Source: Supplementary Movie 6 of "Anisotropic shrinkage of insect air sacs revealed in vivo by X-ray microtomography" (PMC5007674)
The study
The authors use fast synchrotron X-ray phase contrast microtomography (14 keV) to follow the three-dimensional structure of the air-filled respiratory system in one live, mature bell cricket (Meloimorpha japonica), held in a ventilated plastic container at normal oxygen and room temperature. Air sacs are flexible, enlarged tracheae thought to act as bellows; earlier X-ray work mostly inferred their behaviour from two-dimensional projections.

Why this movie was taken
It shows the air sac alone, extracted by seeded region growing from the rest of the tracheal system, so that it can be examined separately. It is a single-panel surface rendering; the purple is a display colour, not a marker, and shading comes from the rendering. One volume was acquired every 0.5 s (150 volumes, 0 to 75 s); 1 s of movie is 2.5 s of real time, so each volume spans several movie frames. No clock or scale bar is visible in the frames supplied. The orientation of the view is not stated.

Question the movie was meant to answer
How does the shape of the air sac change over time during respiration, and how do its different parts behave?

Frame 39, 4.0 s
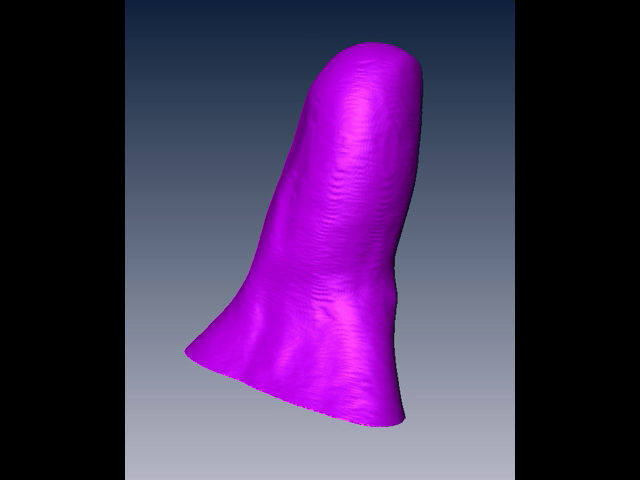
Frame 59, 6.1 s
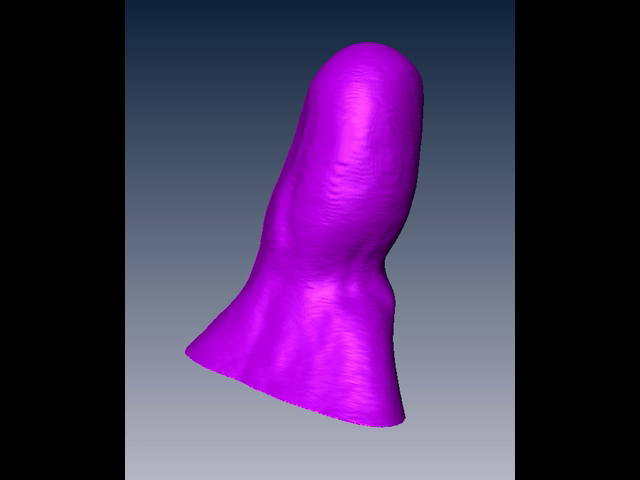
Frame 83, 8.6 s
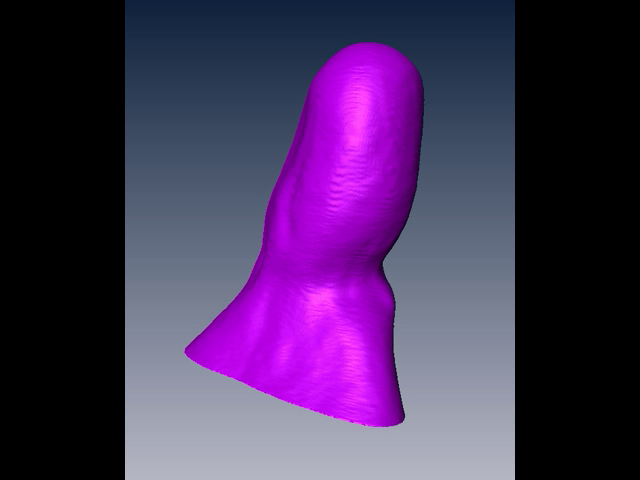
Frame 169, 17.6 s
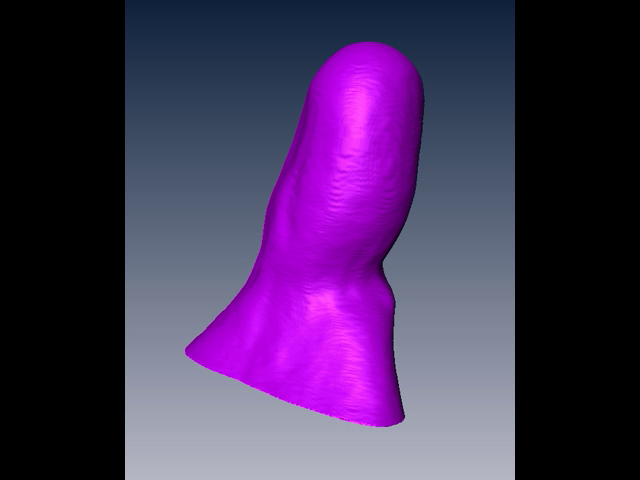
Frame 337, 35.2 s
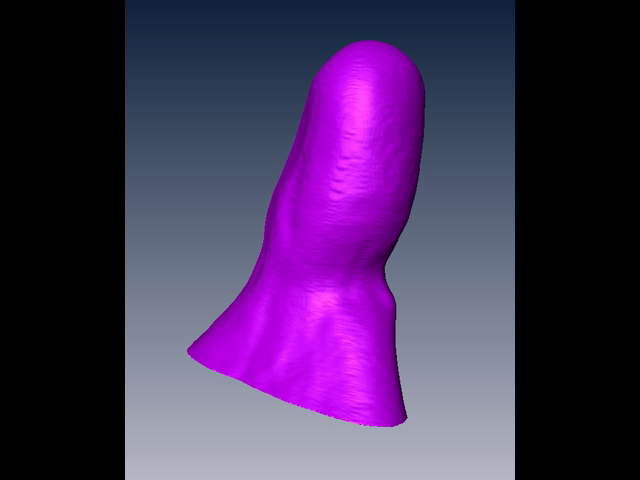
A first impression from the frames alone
Two rhythms reshape one sac at different rates, in a near 4:3 pattern. Seen: the kymograph shows slow waist pinches deepest near 7.5, 16, 24, 33.5, 41, 50, 58.5 and 68.5 s, and narrow strokes near 3, 14, 25, 36, 47, 61 and 74.5 s. A stroke can meet an open neck (3, 47, 74 s), the start of closing (14 s), the pinch itself (25 s) or its late part (36, 61 s), so one fixed cycle cannot give both. The order of phases nearly repeats after about four pinches and three strokes (compare 3 and 36 s, then 14 and 47 s), and afterwards the repeat is looser. Inference: either two independent oscillators, such as gut or another organ plus the respiratory pump, or two weakly coupled ones. With seven strokes, chance near-commensurability is a strong alternative.

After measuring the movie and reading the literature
Cricket's "air sac" may be its gas-filled crop
In one living cricket, a gas-filled sac is squeezed by a slow pinch about every 8.6 s and a quick stroke about every 11.8 s with no detectable fixed timing between them, and its anatomy raises the untested possibility that it is the front of the gut rather than a breathing bellows.

The test that would settle the organ, tracing the sac to mouth and gut, cannot be run on these files; what follows separates what is seen from what is inferred.

In one bell cricket, a gas-filled sac behind the neck is deformed by two movements. Its waist closes slowly about every 8.6 s (8 closings). The lobe in front makes a brief stroke about every 11.8 s (7 strokes), with the base widening in 7 of 7 and the silhouette waist in 6 of 7. Three raw-slice movies show the rhythms, so rendering did not create them, but they are the same animal and the same 75 s.

The authors already plot these periods. They do not analyse their relation. Strokes show no fixed position in the pinch cycle (R = 0.17, p = 0.72), although 3 of 7 lie near closing and two phases are extrapolated. The 4:3 pattern is not supported: the ratio is 1.37 (1.24-1.52), drifting from 1.32 to 1.46, and clustering is no better than chance (p = 0.26-0.50). Seven strokes cannot exclude weak coupling, and both rhythms slow near the end.

The movements differ in reach. The pinch dominates at the waist, with a small change at slice 180 and none above null at slice 290. The stroke is clear at slices 180 and 290, weak at 110, and shifts nearby tracheae. The paper's trachea 1 dips at all seven strokes, by eye.

Which organ moves? The paper says air sac. A gas-filled foregut fits the anatomy at least as well: a median, unpaired sac with a closed front, no visible tracheal junction, a cone of soft tissue towards the neck, and no other gut lumen recognised in three slices. Gas in a Gryllus gut has been scanned, and locust foregut has two rhythm generators.

Several measurements do not favour this. The bright rim around the sac is absent on two tracheae in slice 290, but another gas space in slice 180 has nearly as strong a rim (16.9 against 21.7). Small structures beside the waist move with the pinch, as they would with an outside muscle. The wall band barely thickens.

I therefore put the foregut at 0.6 and a true air sac moved by two body muscles at 0.35. If the foregut reading is right, the "air input" reported for this animal would not be respiratory. A larger scan or a contrast meal would decide.

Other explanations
1. True air sac worked by two body movements (ventilatory pump plus another muscle): about 0.35. For: the authors' label; strokes move tracheae and compress trachea 1; tissue beside the sac moves with the pinch; a rim also occurs on 1 of 3 well-sampled other gas spaces. Against: no visible tracheal junction, median closed front, no other gut lumen recognised.
2. Weakly coupled oscillators or 4:3 locking: about 0.15. For: both rhythms are slower after about 55 s; strokes at 36 and 61 s coincide with reopening, and 3 of 7 lie near closing. Two-cluster phase preference was not tested. Against: ratio drifts from 1.32 to 1.46, p = 0.26-0.50, no consistent reset; power is low.
3. One cycle with a fixed follower: about 0.05. Against: stroke phases vary, R 0.12-0.17.
4. Passive gas shift from lobe to base and waist during strokes: likely contributes (base 7 of 7, silhouette waist 6 of 7), but does not set the timing.
5. Artefact (frame repeats, segmentation, whole-animal motion): below 0.03. Raw slices in 3 of 3 measured movies show it. Alternating volume-to-volume jitter exists but is smaller than the events.
(Rivals 1 and 2 answer different questions, so the figures need not sum to one.)

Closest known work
Nearest: PMC5007674 (source; opened): same two rhythms and periods. Left as new: the test for fixed phase and 4:3, and the foregut alternative.
PMC3429060 (opened, passages): locust foregut pumps air at moult; its frontal and hypocerebral ganglia generate rhythms, and the hypocerebral ganglion shows both an independent rhythm and one synchronised with the frontal ganglion; a slow control condition averaged 0.073 Hz (SD 0.087). Differs: isolated locust preparations.
PMC13258001 (opened, passages): micro-CT; Fig 6 caption lists an air-filled alimentary canal in Gryllus sp. Differs: static, different genus, and the passages read do not discuss the bell cricket paper.
PMC1831761 (opened, passages): X-ray video of crop squeezing in a beetle, and an oesophageal air bubble moving during tracheal compression. Differs: two-dimensional, no two-rhythm measurement in the passages read.
PMC11418177 (seen in search, not opened): unidirectional ventilation in hawkmoths.

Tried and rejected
1:1 and 4:3 phase locking against shuffled and jittered strokes: not supported. Reset of the pinch by strokes: no consistent relation in 5 usable cycles. Two-cluster phase preference: not tested. Rim as proof of a gut wall: rejected as decisive, because one other gas space in slice 180 has a similar rim. Wall thickening: 23.8 to 25.6 px, too small and threshold-dependent. Pinch confined to the sac: rejected, neighbours at slice 110 also move, and slice 180 changes at 2.3 times its null. Threshold tracking of small tracheae: too noisy. The automatic stroke detector on slice 180 gave one false event (21.5 s) and missed the 74 s stroke, so times were taken from the traces. The last search was refused, limit reached.

